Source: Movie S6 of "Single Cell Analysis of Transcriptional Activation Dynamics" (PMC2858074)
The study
The authors use 2-6-3 cells, a human U2OS osteosarcoma line carrying about 200 copies of an inducible transgene integrated at one site on chromosome 1. They switch the transgene on and film regulatory factors in single living cells.

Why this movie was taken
It is one of a series pairing the activator with different tagged factors, here Brd2, a double-bromodomain protein that binds acetylated lysines. Cells were transiently transfected with Cherry-tTA-ER (red; Tet repressor-VP16 activator fused to the estrogen receptor hormone-binding domain, so tamoxifen-inducible, with binding repeats in the transgene) and YFP-Brd2 (green). Three panels show the same field: red, green and, apparently, their merge (layout inferred from the colours; no labels). Spinning-disk confocal, 100x objective, stacks of 6 planes 0.5 µm apart, one frame every 1.5 min for about 40 min. Tamoxifen (1 µM) was added just after the first time point (about 0 min). No clock or scale bar is printed, and the scale is not stated.

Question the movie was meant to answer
Do the distributions of the activator and Brd2 change after tamoxifen, where, and when does each change relative to the other?

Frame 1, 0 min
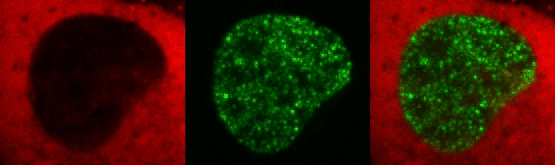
Before tamoxifen, this osteosarcoma cell holds its activator away from the genes it is meant to switch on. Cherry-tTA-ER fills the cytoplasm and leaves the nucleus dark. From other work, unliganded ER hormone-binding domain fusions are held inactive in Hsp90 chaperone complexes; tamoxifen binding should release the protein to enter the nucleus. There its Tet repressor part can bind the repeats in the roughly 200-copy transgene array, and VP16 can recruit coactivators, including histone acetyltransferases. So many binding sites in one place should make the array visible as a spot once it is occupied, but no activator spot is present yet. The weak activator signal inside the nucleus, strongest near its indented side, may be cytoplasm above or below a thin part, or a little leak.

YFP-Brd2 is already entirely nuclear, concentrated in many small foci, probably acetylated chromatin bound through its bromodomains, and sparse in several patches that are probably nucleoli. A larger Brd2 cluster lies at the nuclear edge beside the indentation, but without bound activator nothing identifies it as the array. The test is whether Brd2 gathers where the activator binds, and how long after; a lag would suit recruitment through newly acetylated histones.

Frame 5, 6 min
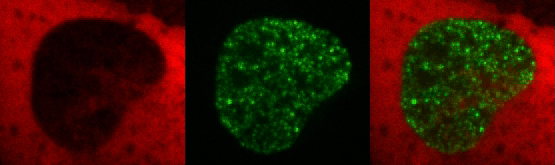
Tamoxifen has not yet produced a clear nuclear change: Cherry-tTA-ER remains overwhelmingly cytoplasmic after about 6 minutes, and the array is not clearly occupied. A faint haze of activator inside the nucleus has strengthened slightly, but only in the half beside the indentation, while the far half has not risen at all. Protein released into the nucleus should spread through it within seconds, so the haze is more likely cytoplasm above or below a thin part of the nucleus than new import. The darker patch within it was already there before tamoxifen and is not poor in Brd2, so it is not a nucleolus excluding imported protein. In the lobe across the indentation one point of activator is about a third brighter than its surroundings, too weak by itself to call binding. Slow entry would make sense if the receptor domain must bind drug and leave its chaperones before import.

YFP-Brd2 keeps its many foci and sparse patches, with no new lasting accumulation. The cluster at the nuclear edge looks looser, but individual foci shift and flicker between frames, and no activator marks that site. Brd2 therefore shows no detectable response yet, as expected if its recruitment depends on activator binding.

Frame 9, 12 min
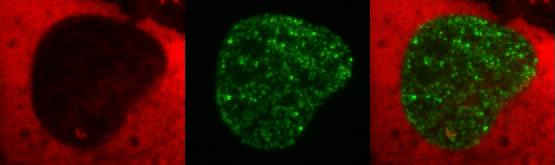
Activator has now reached and bound the transgene array, and Brd2 has begun to follow it there. Cherry-tTA-ER first stands out as a faint spot at about 8 minutes, in the nuclear lobe across the indentation from the edge cluster of Brd2. By 9 minutes it is clear, and it persists in place to 12 minutes as a small, irregular, slightly curved body. The cytoplasm still holds most of the activator and the nucleoplasm remains dark, so a small imported fraction is probably being captured by the many clustered Tet repressor binding sites. The curved shape may reflect folding of the array. The haze beside the indentation is back near its starting level, so activator is not building up in the nucleus generally.

YFP-Brd2 was sparse at this site before the activator came, at about 0.7 times its immediate surroundings. It starts to rise at about 9 minutes and reaches about 1.7 times its surroundings by 10 to 12 minutes, as a dim patch under the activator body. No other place in the nucleus gains as much over the same minutes, although plenty of Brd2 foci elsewhere are still brighter, which makes the gain easy to miss. Brd2 therefore trails the first visible activator by only about one to three minutes. The Brd2 edge cluster is not the array. A short lag leaves room for quick histone acetylation in between, but also for more direct recruitment.

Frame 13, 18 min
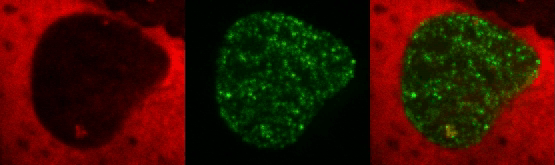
Brd2 keeps accumulating on the activated transgene array, faster than the activator itself is now arriving. The dim YFP-Brd2 patch under the Cherry-tTA-ER body strengthens at nearly every time point, from about 1.7 times its surroundings at 12 minutes to about 2.3 times at 18 minutes, and now resolves into a compact group of foci. A number of single Brd2 foci elsewhere are brighter, but hardly any area of this size in the nucleus holds as much Brd2. This steady climb at one place is unlike the flicker of ordinary foci and supports real recruitment. Brd2 has come about halfway to its present level by roughly 12 minutes, whereas activator did so by about 8. That slower rise would fit VP16 first bringing in acetyltransferases whose histone marks the bromodomains then bind, but the timing alone cannot show this.

The activator body has become somewhat larger and more irregular, suggesting further binding, some opening of the array, or both. The nucleoplasm remains dark. Small activator specks near the opposite nuclear edge at 16 and 18 minutes do not stay in one place, so they are unlikely to be a second array.

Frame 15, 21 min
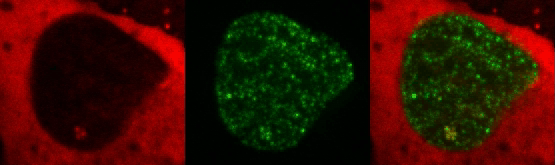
Brd2 is now stably associated with the activated transgene array. The compact YFP-Brd2 group seen at 18 minutes stays over the Cherry-tTA-ER body at 20 and 21 minutes, and both signals break into a few matching lobes. This shared shape, at a site where Brd2 was sparse before the activator bound, argues against a chance overlap of flickering foci. Single foci within the group are no brighter than the brighter ones elsewhere, but the group as a whole, at about 2.5 times its surroundings, now holds more Brd2 than any other area of its size in the nucleus. The enrichment is therefore strong for a region, built from many ordinary foci rather than one exceptional spot, as expected if many gene copies each gain some Brd2. Bromodomains holding newly acetylated histones would probably explain it, but acetylation is not seen here.

The activator body keeps about the same brightness, with a slightly more open, ring-like outline at 21 minutes that may reflect array rearrangement or just a change of focal plane. Most activator remains cytoplasmic and the nucleoplasm dark, so the array still appears to capture a small imported fraction. Elsewhere, Brd2 keeps its general pattern, so the response looks local.

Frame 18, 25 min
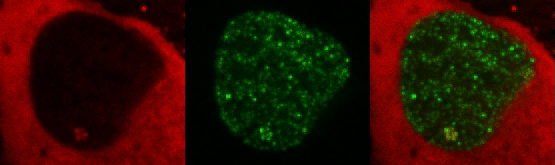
Brd2 stays bound to the activated transgene array and has perhaps become slightly more concentrated there. From 21 to 25 minutes, YFP-Brd2 remains over the Cherry-tTA-ER body at every time point, and by 25 minutes it forms a fuller, lobed cluster that stands out better from nearby foci. The activator body keeps about the same size and an open, irregular outline. It does not brighten, so any late Brd2 gain is not matched by an obvious gain in activator. That would fit continued histone acetylation under already bound VP16, but the gain is close to the flicker of Brd2 foci.

The two proteins also overlap at the pointed nuclear tip, but only as a diffuse, shifting patch against the cytoplasm. This is probably thin nucleus and cytoplasm sharing the imaged depth as the tip shifts and blunts slightly, not a second binding site. Cytoplasmic activator dims somewhat while the nucleoplasm stays dark, so bleaching or cell-shape change is more likely than bulk import.

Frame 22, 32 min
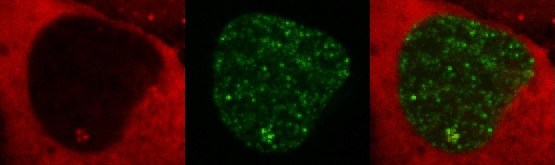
Brd2 now forms its strongest accumulation in the nucleus at the transgene array, so the slight gain suspected at 25 minutes looks like real, slow enrichment. YFP-Brd2 stays over the Cherry-tTA-ER body at every time point. By 32 minutes it forms a tight group of foci that includes the brightest in the nucleus, at nearly three times its surroundings, while Brd2 elsewhere dims a little. That local contrast argues against a general rise in signal, although a focus shift could still sharpen the group.

The activator body barely grows or brightens, and by 32 minutes it resolves into several small points around a dimmer centre. These may be separate stretches of a partly opened array. Activator brightness at the array rises and dips with that of the cytoplasm over these minutes, being higher at 27 to 28 minutes and lower at 30 to 32, so the dip is probably shared focus or illumination and does not show release. Activator occupancy therefore changes little while Brd2 still creeps up, as expected if bound VP16 keeps recruiting acetyltransferases, though acetylation remains unseen.

The nucleoplasm stays dark throughout, so the cytoplasm is not losing activator to bulk import. The overlap at the nuclear tip remains diffuse and variable, unlike the array.

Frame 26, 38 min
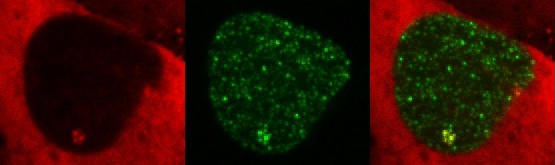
The activated transgene array still gains protein, slowly, with no sign of a new phase or of release. Cherry-tTA-ER and YFP-Brd2 overlap there at every time point. By 38 minutes the activator body is about a third brighter than at 32 minutes and brighter than at any earlier time. Cytoplasmic activator rises by about a fifth over the same interval, so part of that gain is probably shared focus or illumination, and the rest suggests that occupancy is still creeping up. Brd2 stays in a tight, lobed cluster, the strongest in the nucleus, and gains about a fifth while Brd2 elsewhere rises by under a tenth. Sustained binding would fit activator and acetylated histones being continually renewed at the array, although neither exchange nor acetylation is visible here.

Beside the indentation, an activator-rich patch sharpens at the nuclear edge, but it merges with the cytoplasm and has little matching Brd2, so it is probably a cytoplasmic fold rather than a second array. Because cytoplasmic activator has recovered, its earlier dimming was more likely cell-shape or focus change than bleaching. The nucleoplasm remains dark.

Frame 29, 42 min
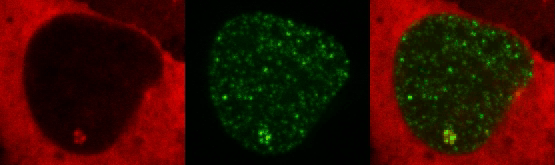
The transgene array keeps both proteins to the end of the movie, with no further recruitment or release that exceeds frame-to-frame variation. Cherry-tTA-ER stays in a few small points around a dimmer centre, and YFP-Brd2 forms a matching lobed cluster at every time point, probably on separate stretches of a partly opened array. Signal leaking between channels is an unlikely cause of this match, because bright Brd2 foci elsewhere show no activator and the activator-rich cytoplasm shows no Brd2.

The cytoplasm reshapes a little along the nuclear tip, and the activator-rich patch beside the indentation still merges with it. This supports cell-shape change behind the local activator variation.

In this cell, then, activator stands out at the array by 8 to 9 minutes, and Brd2 starts to gather there at about 9 to 11 minutes, only about one to three minutes later. The larger difference is in pace: activator reaches half its final level by about 8 minutes, Brd2 by about 13 to 14, and Brd2 keeps rising until about 38. Most activator remains cytoplasmic throughout. That order fits bromodomain binding to histones acetylated after VP16 arrives, but testing it would need an acetylation reporter or a bromodomain mutant.

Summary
This cell holds its activator in the cytoplasm until tamoxifen lets some reach the transgene array, where Brd2 soon gathers too. At 0 min Cherry-tTA-ER is cytoplasmic, probably held by chaperones as in other ER fusions [PMC4117762], while YFP-Brd2 already occupies many nuclear foci, probably acetylated chromatin. The activator first stands out at the array at about 8 to 9 min and forms a small curved body by 12 min, presumably bound through its Tet repressor part to the clustered repeats. Brd2, sparse at this site beforehand, starts to rise there at about 9 to 11 min, is about 1.7 times its surroundings at 12 min and 2.5 times at 21 min. By 32 min it forms the strongest Brd2 accumulation in the nucleus, although Brd2 signal elsewhere has fallen. Activator binds mostly within the first 12 to 16 min and then gains slowly. Both remain to 42 min, with the nucleoplasm still dark to activator. VP16 probably recruits acetyltransferases whose histone marks Brd2's bromodomains bind, as Brd2 binds acetylated H4 elsewhere [PMC3493454], but this movie shows neither acetylation nor transcription.

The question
The movie answers this well for place and order, less so for cause. Both proteins become concentrated at one nuclear site, the array, while most activator stays cytoplasmic and most Brd2 foci stay dispersed. Neither is enriched at the site at 0 min. Activator stands out first, and Brd2 follows within about one to three minutes, which is only one or two frames, so the onset lag is poorly resolved. The pace differs more clearly: activator reaches half its final level by about 8 min and Brd2 by about 13 to 14 min, and Brd2 goes on rising to about 38 min. Surrounding foci could hide earlier, weak Brd2 binding, so the true lag may be shorter still. In companion movies of other cells, the acetyltransferase GCN5 and the related Brd4 appear at the array almost together with the activator, so a short lag is not unusual. One cell, without an untreated control, cannot establish dependence on the activator.

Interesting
First, the activator stays mostly cytoplasmic and the nucleoplasm stays dark 42 min after tamoxifen, although the array is occupied. Companion cells show the same. Slow release, limited import or rapid export could explain this. I am confident of the distribution, not the cause. Blocking export and varying the tamoxifen dose would help separate these.

Second, the activator body goes from a small curved shape at 12 min to several points around a dimmer centre by 32 min, with matching Brd2 lobes. The array in the companion Brd4 cell also resolves into several points. The array may be partly unfolding into separate domains. I am moderately sure of the shape change, less of unfolding, since focus and brighter signal contribute. Super-resolution volumes with a DNA label and a transcription inhibitor would test it.

Third, a bright Brd2 focus at the nuclear edge, on the side away from the indentation, stays near the same place at every time point from 0 to 42 min without activator, while many other foci flicker. It may be a stable, highly acetylated domain. I am fairly sure it is the same focus. Photobleaching recovery and a bromodomain inhibitor would test its binding.

